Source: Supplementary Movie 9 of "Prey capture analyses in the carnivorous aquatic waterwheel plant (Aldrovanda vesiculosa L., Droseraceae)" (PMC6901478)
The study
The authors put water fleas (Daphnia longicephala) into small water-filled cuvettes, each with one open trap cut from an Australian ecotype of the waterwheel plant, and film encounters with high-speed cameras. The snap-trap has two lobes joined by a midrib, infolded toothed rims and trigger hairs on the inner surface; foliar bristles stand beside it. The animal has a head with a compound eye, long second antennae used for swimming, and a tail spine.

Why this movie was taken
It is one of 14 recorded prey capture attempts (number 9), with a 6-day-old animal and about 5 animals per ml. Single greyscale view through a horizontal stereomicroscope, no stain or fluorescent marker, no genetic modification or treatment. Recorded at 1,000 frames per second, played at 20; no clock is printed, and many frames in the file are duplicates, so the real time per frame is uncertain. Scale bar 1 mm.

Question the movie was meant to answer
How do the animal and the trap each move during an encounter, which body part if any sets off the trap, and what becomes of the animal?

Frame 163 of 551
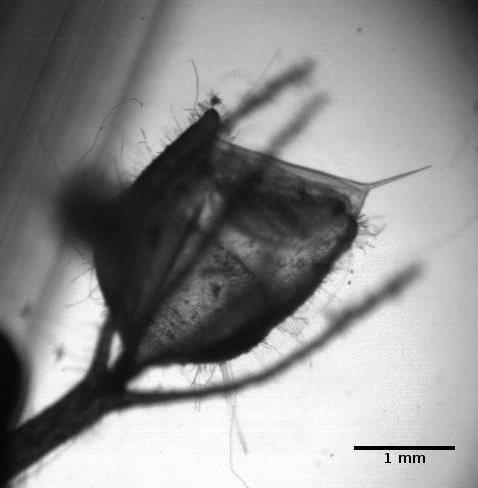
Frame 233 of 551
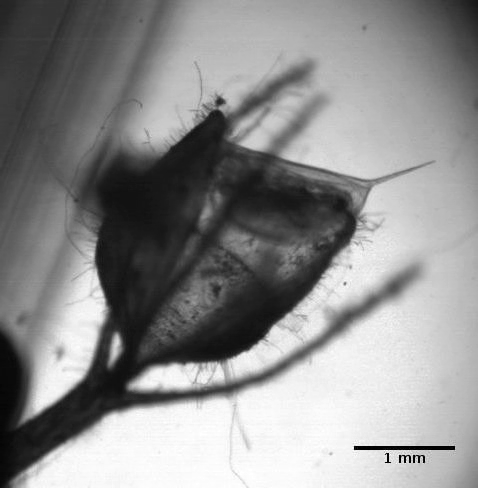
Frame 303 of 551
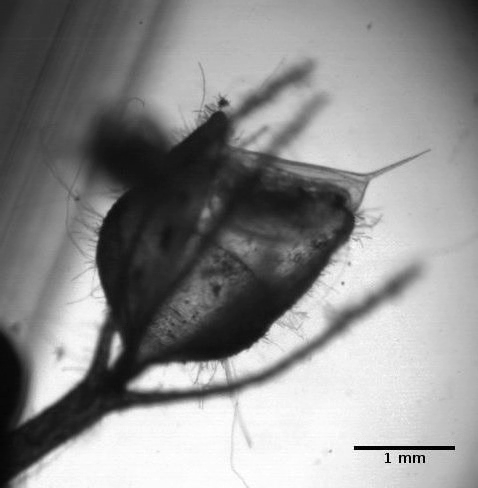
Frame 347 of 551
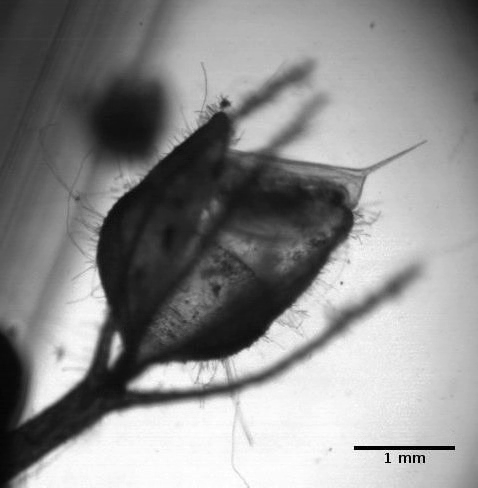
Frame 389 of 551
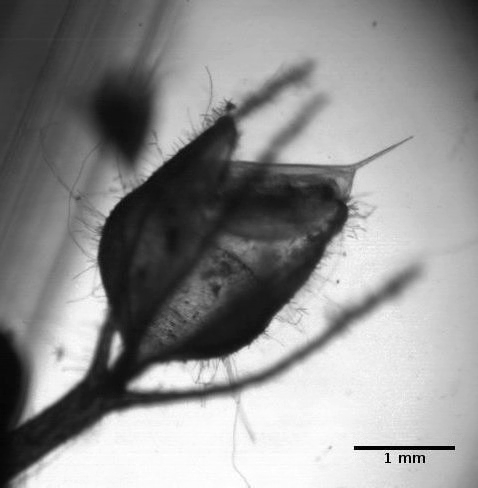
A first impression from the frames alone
The trap closes in two stages: a slow paired creep of about 165 frames, then a faster phase about ten times quicker that ends after roughly 35 frames. Seen: both rims approach from about frame 195, losing about 0.16 mm of gap by frame 360. They then lose about 0.18 mm between about 365 and 400, while the petiole stays still. The creep continues through frames 303-347, when the flea is almost motionless, so its strokes alone do not explain it. Known: this trap is usually described as one abrupt snap driven by turgor loss plus stored elastic stress. Inference: a sub-threshold or slow turgor stage may have become visible because prey or a weak trap held back the elastic release. Passive recoil of loaded lobes, or pulling by the flea's limbs, remains possible.

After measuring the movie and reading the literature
Prey-blocked waterwheel trap closes slowly, then fast
In one filmed capture, a waterwheel plant trap with a water flea wedged across its mouth made a small quick closing step, crept shut for about 150 frames, then moved about six times faster; the wedged flea is the likeliest reason, but that was not tested.

What is not tested comes first. Nothing here blocks or frees a trap, no electrical signal was recorded, and only five of the other movies were opened, so the cause is inferred.

What is seen, in this one event: the rims close unevenly. A tuft on the upper rim and bristles on the lower rim gave a gap with 0.06 px noise (10 um per px); the petiole drifts less than 1 px and no duplicate frames were found. The gap is near-steady until frame 190, loses about 0.05 mm in a quick step near 198-208, creeps at about 0.9 um per frame to 360, runs at 5.6 from 365 to 400, then plateaus. The reader's distances hold. The creep hides a quick first step, the ratio is about six (eight at peak), not ten, and midrib motion was not shown.

Onset agrees with the authors' 199 ms inside the trap before triggering, if the file begins near trap entry at one millisecond per frame. That time base fits PCA3 and PCA5 but is not confirmed by PCA12 or PCA14. If it holds, this is triggered closure, not a sub-threshold prelude. The creep continues while the flea's trunk is nearly still (280-347), and earlier strokes changed the gap only 1-2.4 px, reversibly.

Comparison: slow-then-fast closing appears in 2 of 3 clamped events (PCA9, PCA5). The third, PCA7, is only partial: its rims start at different times without strong acceleration. It appears in 0 of 2 measurable events not slowed by clamped prey: PCA3 closes in about 11 frames, with a small later step of one rim, and PCA14 moves at nearly constant rate until its file ends, unfinished. Algae on PCA5, 7 and 14 confound this. The authors already say clamping slowed PCA5, 7 and 9; Figs 2 and 4 and the supplement show no closing curve. The likeliest account is that the wedged flea held the lobes apart and closure ran on when that eased. No slip was resolved.

Re-stimulation stays open: a stroke at 353-367 precedes the fast phase as one at 186-198 precedes the first step, but one at 264-273 was followed by nothing similar. Venus flytraps close slow-fast-slow by buckling (PMC4902084), which that paper denies for Aldrovanda.

So this is a measured detail of a slowing that the source paper already names. Rim tracking in all 14 captures, and blocked versus empty traps with recorded action potentials, would decide.

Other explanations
1) Re-stimulation, about 13%. For: an appendage stroke at frames 353-367 just precedes the fast phase, as a stroke at 186-198 precedes the first step. Against: a stroke at 264-273 (1 of the 3 examined) was followed by no acceleration; the stroke may equally loosen the flea. Test needed: action potentials. Not possible here.
2) Intrinsic slow turgor stage before elastic release, about 12%. For: PCA5 also ramps slowly. Against: not seen in PCA3 or in the recorded part of PCA14. Not sub-threshold if the authors' trigger time is aligned correctly.
3) Limbs pulling the rims, or passive recoil, about 6%. For: the first quick step and the fast phase both follow strokes. Against: pre-trigger stroke-linked changes are 1-2.4 px and reverse (frames 93-134), while closing is about 40 px, one way, and continues in quiet intervals.
4) Drift, duplicates, splice or projection of whole-trap rotation, about 4%. Against: petiole nearly still, both rims converge, no duplicates. Out-of-plane rotation cannot be fully excluded with one view. An out-of-focus flea overlapping the upper lobe is unlikely to be the cause, as the lower rim moves as much.

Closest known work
Nearest, opened: PMC6901478 (the source): same trap and event; says clamped prey slows the snap in 3 events; gives no closing curve or stages. Left as new: only the measured course of this one closing.
Opened at passages: PMC4902084: adult Venus flytraps close slow-fast-slow by snap-buckling, seedlings without acceleration; Aldrovanda closes without curvature inversion via a bending midrib. Same: slow then fast. Differs: species, no prey block, mechanism.
Opened at passages: PMC9330566: Aldrovanda closes in 0.02-0.1 s through turgor change plus stored elastic energy; no blocked closure. It cites Westermeier 2018 on Aldrovanda snapping, which my searches did not return and I did not read; it may contain closing curves.
Search hits, not opened: PMC4846995 (electrical activity in Aldrovanda), PMC7351144 (stimuli for Venus flytrap closure).

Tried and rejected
Flea dorsal-angle tracking: too noisy, antennae cross the carapace edge. Automatic block-matching in other movies: no usable tracks; replaced by chosen landmarks, several of which lose lock (PCA5 particle and right rim, PCA14 lower tip and upper lobe late), so only early portions and edge curves were used. PCA12 landmark did not follow the snap, not counted. Vibration as a clock: not shared with other movies. Splice near frame 268: the jump is an appendage stroke with flea and rim motion. No call was left for more movies.

